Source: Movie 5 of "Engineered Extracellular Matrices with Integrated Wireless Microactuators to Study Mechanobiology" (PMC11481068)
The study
The authors glue small magnetic blocks (microactuators, nickel coated with PDMS) into networks of electrospun dextran (DexMA) fibres suspended across microfabricated PDMS wells. An external magnet array sets the block's orientation, so that fibres and the cells on them can be loaded mechanically. They also build a computer model of the network.

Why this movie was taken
It shows the equilibrium configuration, in which the block starts aligned with the magnetic field and the field is not rotated to load the network. NIH-3T3 fibroblasts were seeded on fibres coupled to the cell-adhesive peptide RGD and incubated for 6 h before recording. Single phase-contrast view, no fluorescence: the black block is the microactuator, the thin dark lines are fibres, and the large circle is the well edge, where the fibres are anchored. 25 frames, one every 15 min, with a printed clock from 00:00 to 06:00 h. Scale bar 100 µm.

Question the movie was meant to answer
With the magnetic field held in a fixed direction, how do the fibroblasts, the fibres and the microactuator behave over time?

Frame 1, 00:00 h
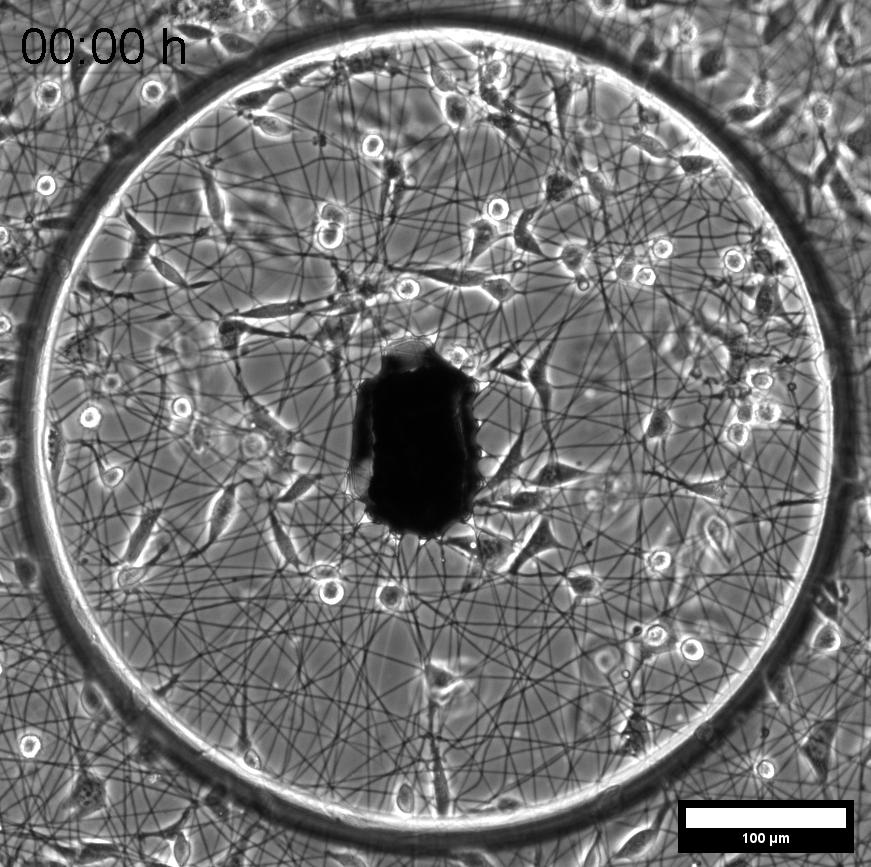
NIH-3T3 fibroblasts here live on a suspended, flexible matrix that they can pull on and rearrange. Their integrins bind RGD on the dextran fibres, and actomyosin contraction passes force through those adhesions. Fibres anchored at the well rim resist the pull, and so does the embedded microactuator, which the fixed field should hold by magnetic torque against rotation more than against sideways displacement. With no imposed rotation, the movie asks what cell-generated force alone does to the fibres and block.

Six hours after seeding, attachment and remodelling are already under way. Many fibroblasts are spindle-shaped or drawn into a few long processes along fibres, as expected when adhesion is confined to thin strands. Others remain round and phase-bright: probably poorly spread, though some could be mitotic or dying, which one frame cannot settle. Just above and to the left of the block, cells sit in knots of converging, curved fibres beside wide open pores, whereas the sparsely populated network below is mostly straight and evenly crossed. That contrast suggests cells have gathered fibres inward, although uneven fibre deposition could contribute. Fibres meet the block along its scalloped edges, so cell tension can reach it; whether that tension moves it needs later frames.

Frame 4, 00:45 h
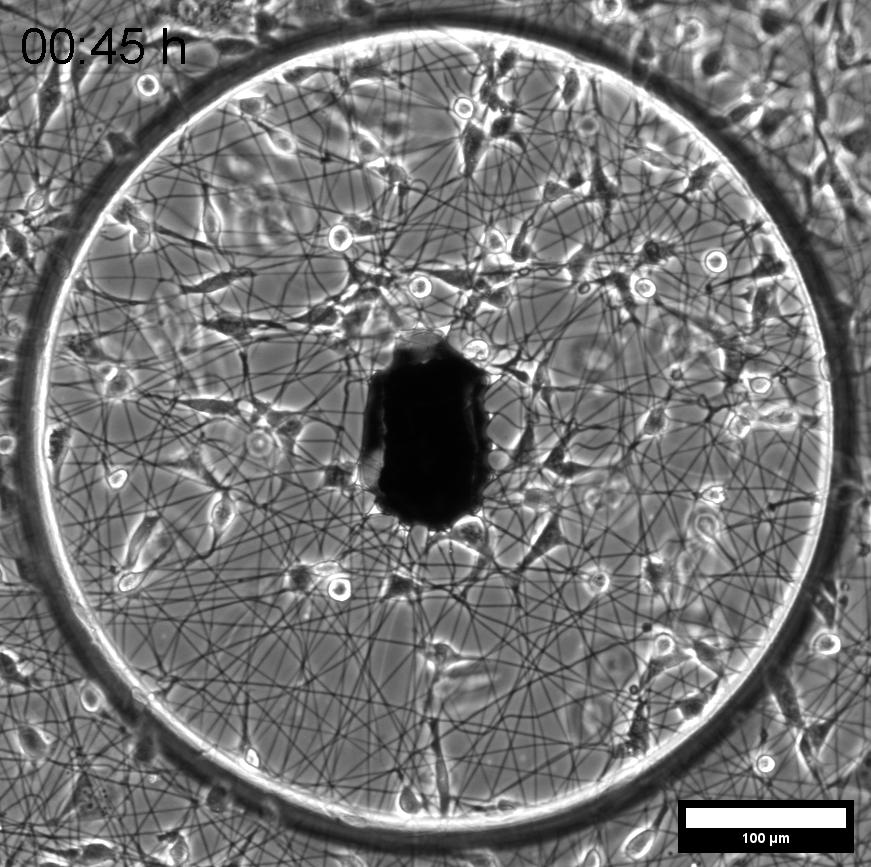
The fibroblasts have moved the microactuator without clearly turning it. The block wavers by no more than about 3 µm per interval until 00:30, then by 00:45 shifts about 8 µm diagonally, rightward and toward the crowded upper network, with its axis kept within about 1°. The well rim stays put, so this is not stage drift. The calm start says little about force: cells outside the well also change only about half as much in the first interval as later, so that gap may have been shorter than the clock says. The later step suggests the balance of opposing tensions changed, probably as some cells contracted and others released their grip. Left of the block, the curved cell-bearing strand had already lost its arc by 00:30, and losing pull there could have contributed; a magnetic gradient pulling on the block is another possibility. The preserved orientation fits a field that resists rotation but leaves position to the fibres.

Meanwhile, cells keep engaging the matrix. Several round, phase-bright cells, including one below the block, have flattened and extended processes, so at least some were late spreaders rather than dying. Above and left of the block, elongated cells have shortened toward the fibre knot, consistent with migration and contraction gathering the network.

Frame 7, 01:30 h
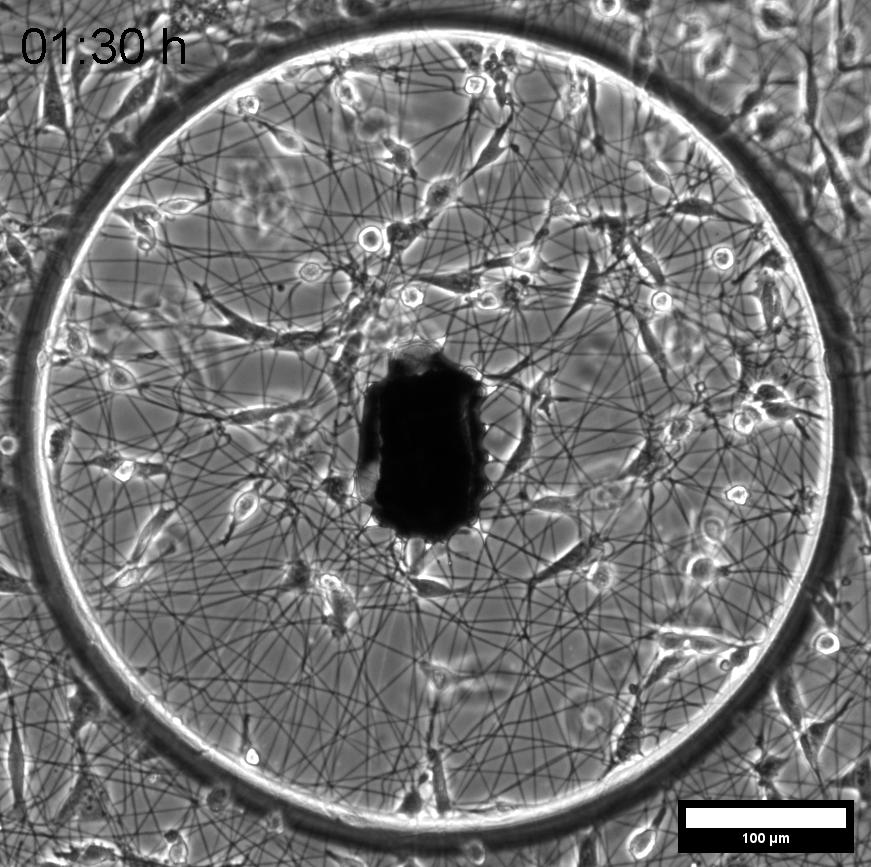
The fibroblasts' pull on the microactuator is a fluctuating tug-of-war. After holding still at 01:00, the block moves about 4 µm left and slightly down by 01:15, then about 5 µm away from the crowded upper network by 01:30, without clear rotation while the rim stays put. The upward shift of the first hour is more than cancelled, but about two thirds of the rightward shift remains, so the force balance has changed direction rather than simply reset. Reversal under a fixed field makes a steady magnetic gradient a less likely main driver. More probably, tension above the block eased, and stretched fibres recoiled or opposing cells pulled it back.

The cells are also reorganising the matrix. Two neighbours left of the block's top align end to end along one strand, which then bows, and elongated cells now bridge the upper rim and the knot. Fibres left of the block become bunched and wavy, consistent with recruitment that leaves slack, whereas the sparse lower network stays mostly straight. More late spreaders elongate, including one near the lower right rim, adding potential pulling sites.

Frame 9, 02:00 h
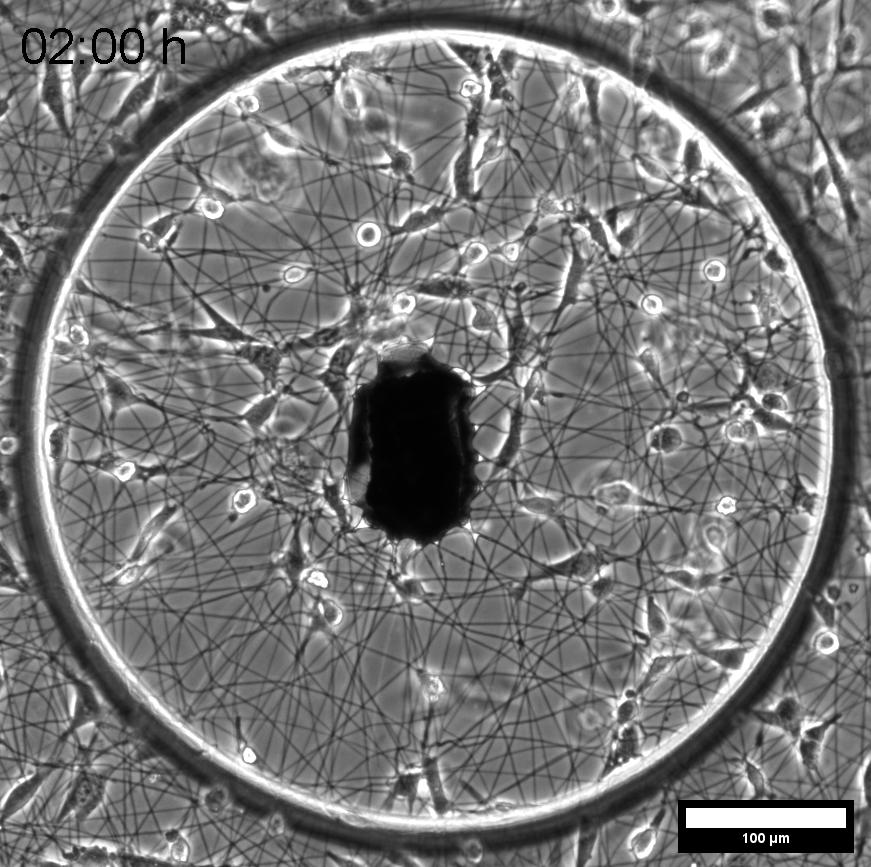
The microactuator continues its leftward excursion, by about 6 µm in two modest steps and slightly downward, again without clear rotation. It now lies left of where it stood at 00:00, so the network is not simply returning to its original balance; cells have probably changed which fibres carry load.

Loss of pull from the right is a plausible cause. The spindle cell up and right of the block, joined to its corner by a long strand, shortens and loses that straight connection. A compact cell nearby elongates down toward the same corner by 01:45, leaving a curved, slack-looking fibre and a wider pore by 02:00. Farther right, another elongated cell retracts into a compact shape. Meanwhile the paired cells on the left pull their strand into a kink, though whether they drag the block or follow it is unresolved.

Late spreading continues near the left rim, but an elongated upper-left cell rounds up, so adhesion is reversible; rounding for mitosis is possible, without division visible yet.

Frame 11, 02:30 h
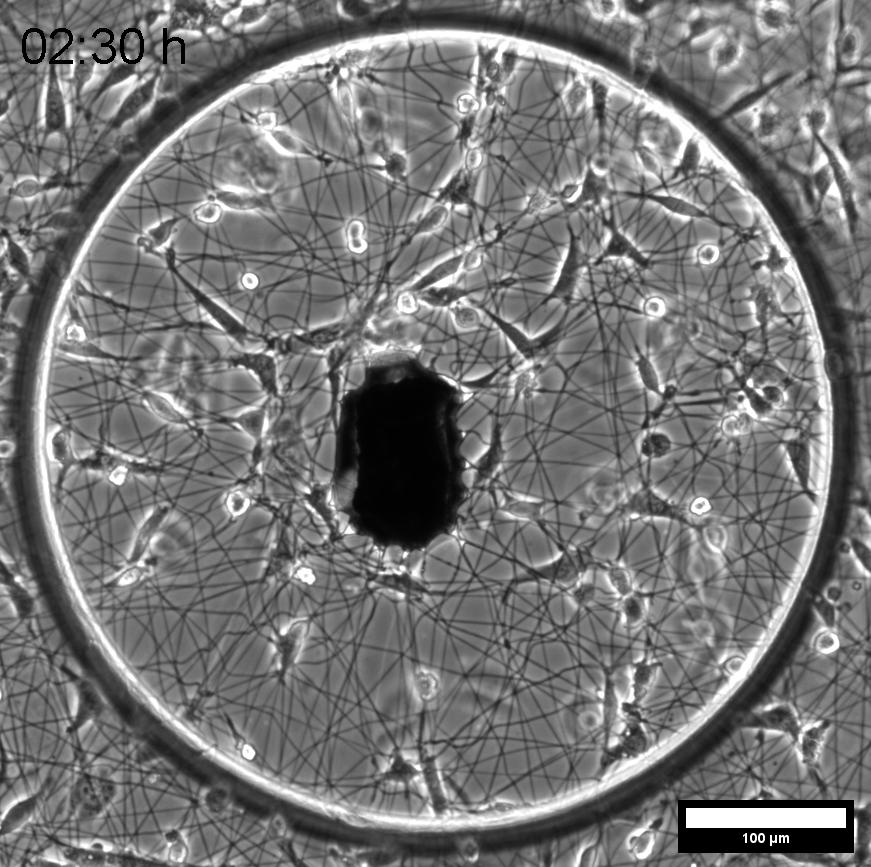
The cells' tug-of-war still favours the left: the microactuator moves about 9 µm further left and slightly down without clear rotation, with the larger step after 02:15. In that same step, the spindle cell along the block's right side shortens and loses its straight link to the cells above. Lost tension there probably lets the left-hand network pull or recoil further, though the block's motion could itself have helped break the link. The cell off the upper right corner draws into a V where strands meet, so some pull on that side is probably redirected rather than abolished.

Above the block, cells realign by 02:15 along straight diagonal strands from the knot toward the upper rim, and a round cell there appears to have spread into a spindle. This probably builds a shared tension path.

A round cell above and left of the block becomes two-lobed by 02:30. That shape fits cytokinesis but also blebbing, so at least one of the round cells may be mitotic and temporarily pulling less; one frame does not settle it.

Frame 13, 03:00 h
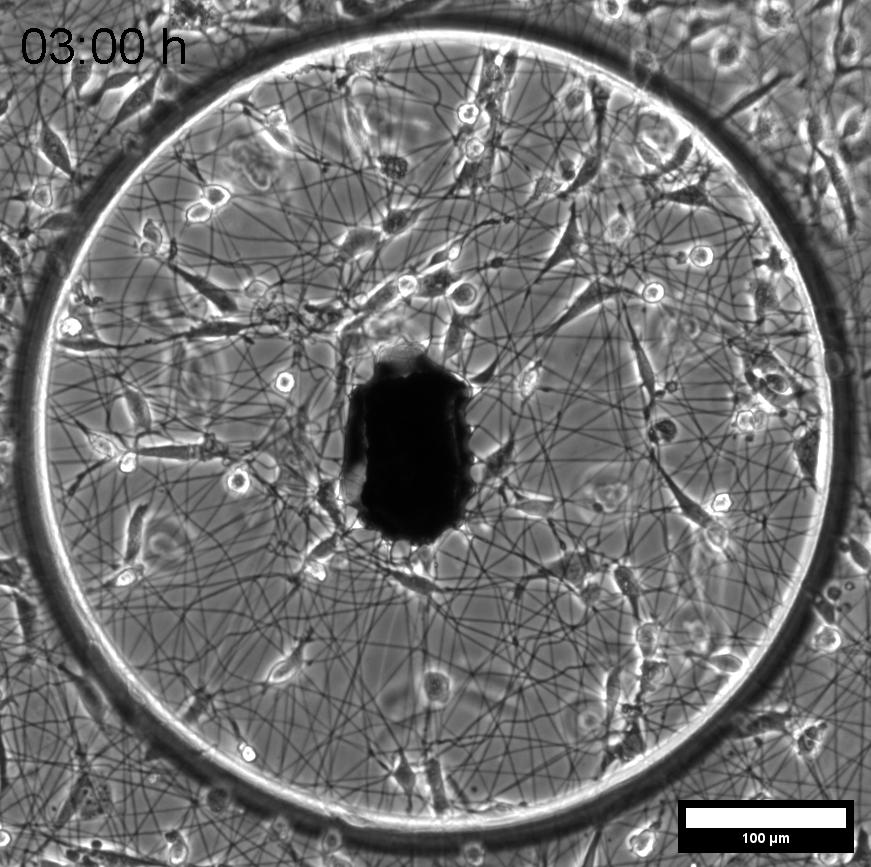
The tug-of-war swings back: the microactuator moves right and slightly toward the upper network in two steps, about 2.5 µm by 02:45 and 3.5 µm more by 03:00, without clear in-plane rotation. Loss of pull on the left is a likely contributor, although it begins in the same interval as the motion, so which came first is unresolved. The strand joining the paired cells above and left of the block, already kinked at 02:30, has buckled into tight waves by 02:45, as a fibre does when its ends approach and it no longer carries tension. The neighbouring cell then stretches toward the left rim, gives up its downward link, and leaves an open pore.

Opposing cells may add pull. The V-shaped cell off the upper right corner straightens by 02:45 and shifts away from the block, and by 03:00 its trailing strand runs straight back to the block's corner. Cells farther right form a nearly continuous chain, and another chain reaches from the block's lower-right neighbours to the rim; both probably share tension.

Adhesion remains reversible: the upper-left spindle rounds up beside an already round neighbour. The two-lobed cell above and left of the block has flattened, but two daughters cannot be distinguished from a spindle that moved alongside, so division is not confirmed.

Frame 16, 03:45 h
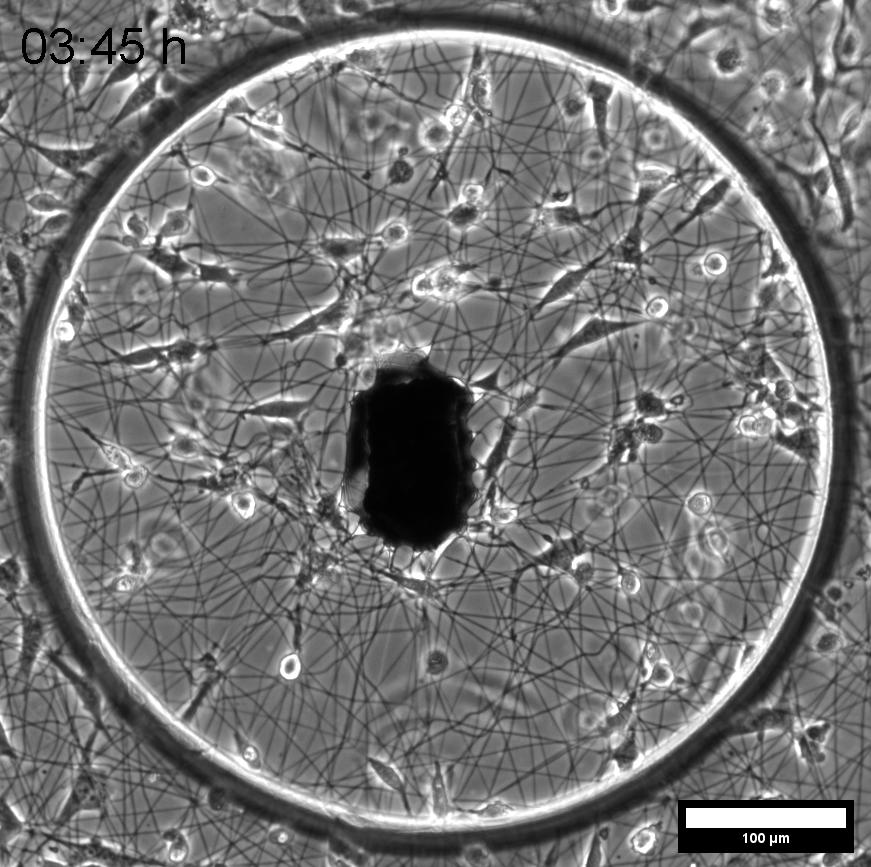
The fibroblasts' hold from above first strengthens, then fails. The microactuator rises about 5.5 µm toward the upper network by 03:15, stays there at 03:30, then moves about 8 µm back down by 03:45, without clear in-plane rotation.

A shared tension path comes apart over the same period. Cells on the diagonal strand above the block draw into a compact, phase-bright cluster by 03:30, losing their link to the knot while the block still holds, so that path alone was not keeping it up. After 03:30 the knot breaks up: the spindles on its left separate from it, and its tightly waved fibres disperse into a more open mesh. The loss of upward tension probably lets the lower fibres recoil and draw the block down. The gathered fibres were therefore probably held at least partly by active cell pull rather than permanently bundled.

On the right, the cell chain also collapses into a cluster, and the chain from the block's lower right to the rim parts by 03:30, so tension-sharing chains are transient. The block drops only after that lower chain has broken, so the chain cannot have pulled it down. Near the block, new contacts form: one cell elongates along its right side, and a round cell on its left has probably spread into a spindle.

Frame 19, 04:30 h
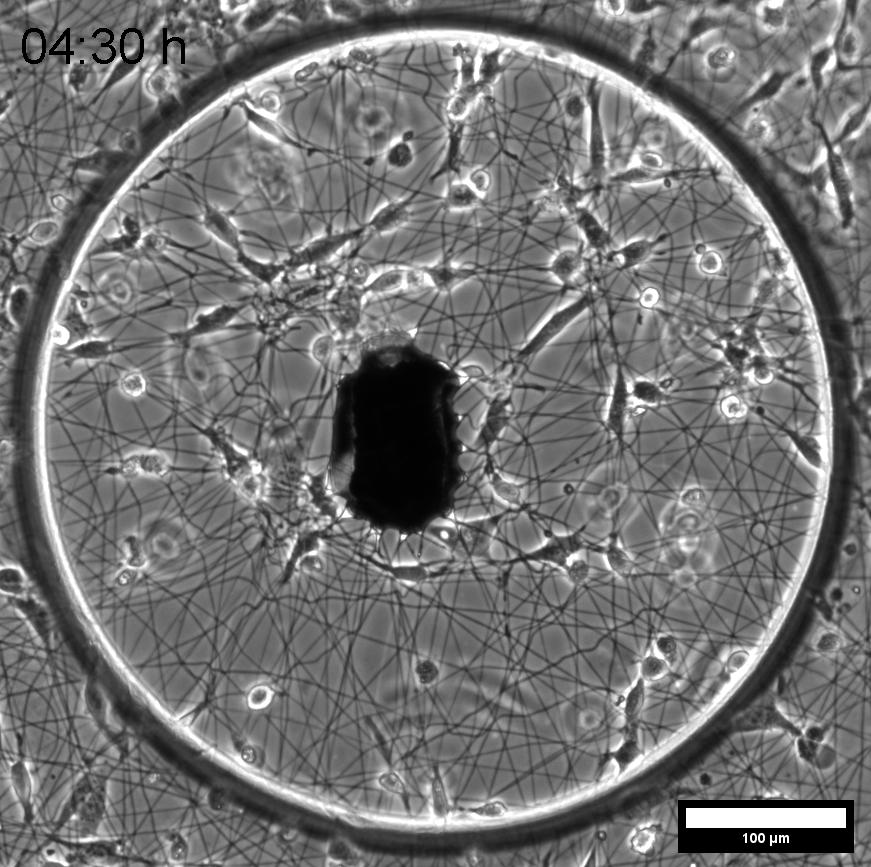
The fibroblasts rebuild the upper pulling site, then draw the microactuator toward it. The block rises about 6.5 µm by 04:00, sinks about 2.5 µm by 04:15, then jumps about 9.5 µm up and left by 04:30, the largest step so far, still without clear in-plane rotation.

The knot's dispersal was brief. By 04:00 cells and fibres converge again above and left of the block, and by 04:30 elongated cells form a V whose apex sits on a wavy bundle, with one arm made of cells aligned end to end. Renewed contraction there is a likely driver of the jump.

Release on the opposite side could have helped. A cell chain linking the block's lower-right neighbours to the lower right rim has re-formed by 04:00, is still there at 04:15, and has parted by 04:30. But the block rose while that chain was forming and sank while it persisted, so the chain does not set block position alone; it may only resist the upper cells.

To the right, the collapsed cluster re-extends into a long strand passing beside the block, so much of that tension may bypass it.

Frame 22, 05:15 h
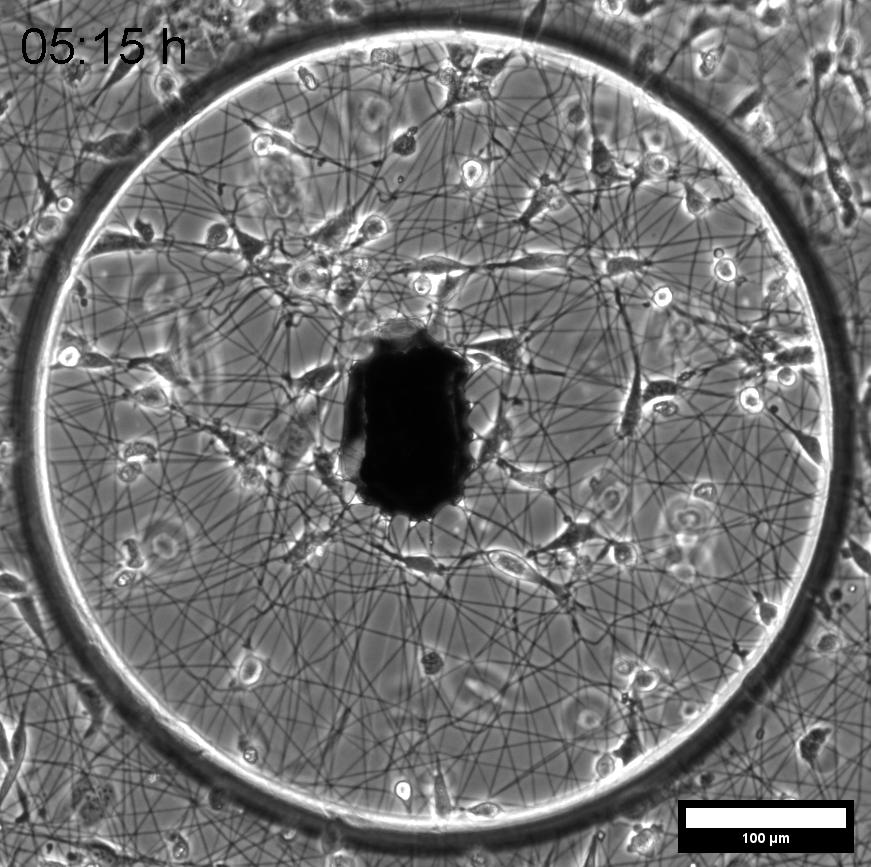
The fibroblasts re-route their upper pulling paths, and the microactuator follows in two phases. The block shifts about 6.5 µm right by 04:45, gives back about half by 05:00, then moves about 8.5 µm by 05:15, mostly toward the upper network and partly right, without clear in-plane rotation.

The V that I credited for the last jump loses its right arm by 04:45, which probably lets the block spring right. Its cells re-engage as a chain from the left rim into the knot. Right of the knot, spindles line up end to end by 05:15, and a triangular cell beneath them stretches down toward the block's top, a likely source of the final lift. A cell also sits on the block's upper right corner, probably the long spindle seen there at 04:45, so tension on that side may no longer bypass the block.

Release from below may have helped. A broad cell under the block's lower right draws into a spindle by 04:45 with one end close against the block, then by 05:15 has moved away along its strand. The cell-bearing strand beneath the block follows it sideways and, by 05:15, rises about 7 µm, nearly as far as the block, consistent with tight elastic coupling through the fibres between them.

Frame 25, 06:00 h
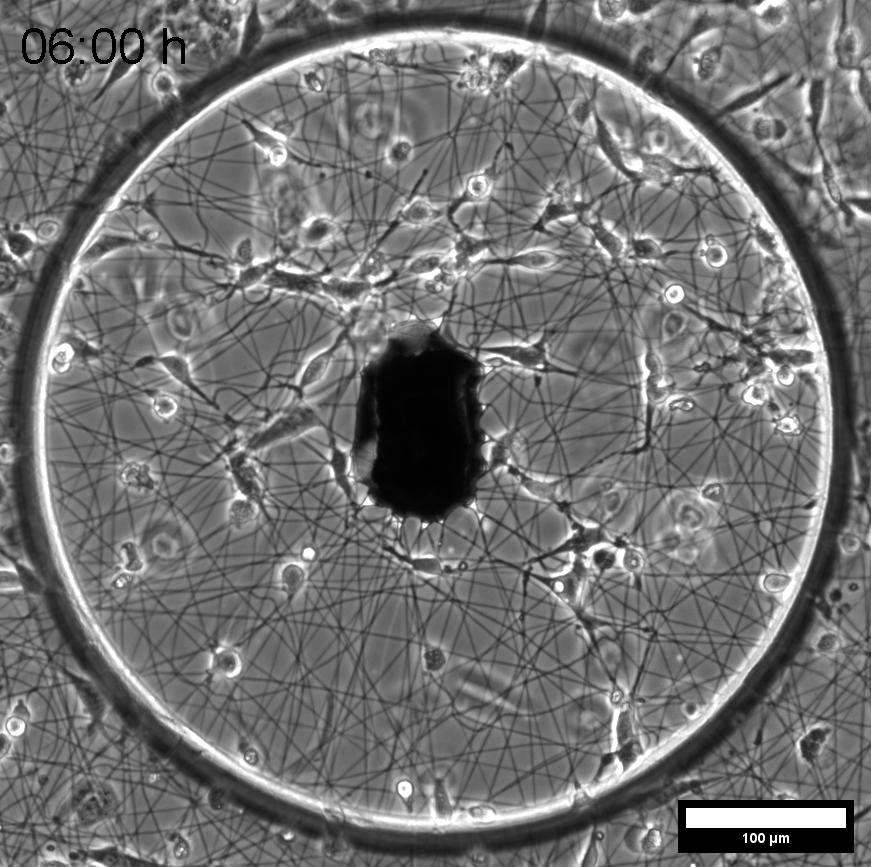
The fibroblasts' tug-of-war never settles: the microactuator rises about 6 µm by 05:30, its farthest point, some 18 µm from its start, drops back about 5 µm by 05:45, then moves about 6 µm right and slightly down by 06:00.

The lift accompanies shortening of the triangular cell and its neighbours just above the block, supporting the contraction I proposed. Those cells round into a looser row by 05:45, probably relaxing that pull. A cell chain from the block's lower right, through a tightened cluster, to the lower-right rim is largely in place at 05:45 and straighter by 06:00; it may add rightward and downward pull to the final step, but similar chains at 03:15 and 04:00 accompanied rises. On the opposite side, the cell below and left of the block rounds up, probably easing resistance. A new spindle to the left and a chain from the left rim across the knot show that other pulling paths keep forming.

Over six hours, cells and fibres repeatedly displaced the block while its axis stayed within about 1° of the starting direction, consistent with the fixed field constraining orientation, although balanced cell torques could contribute.

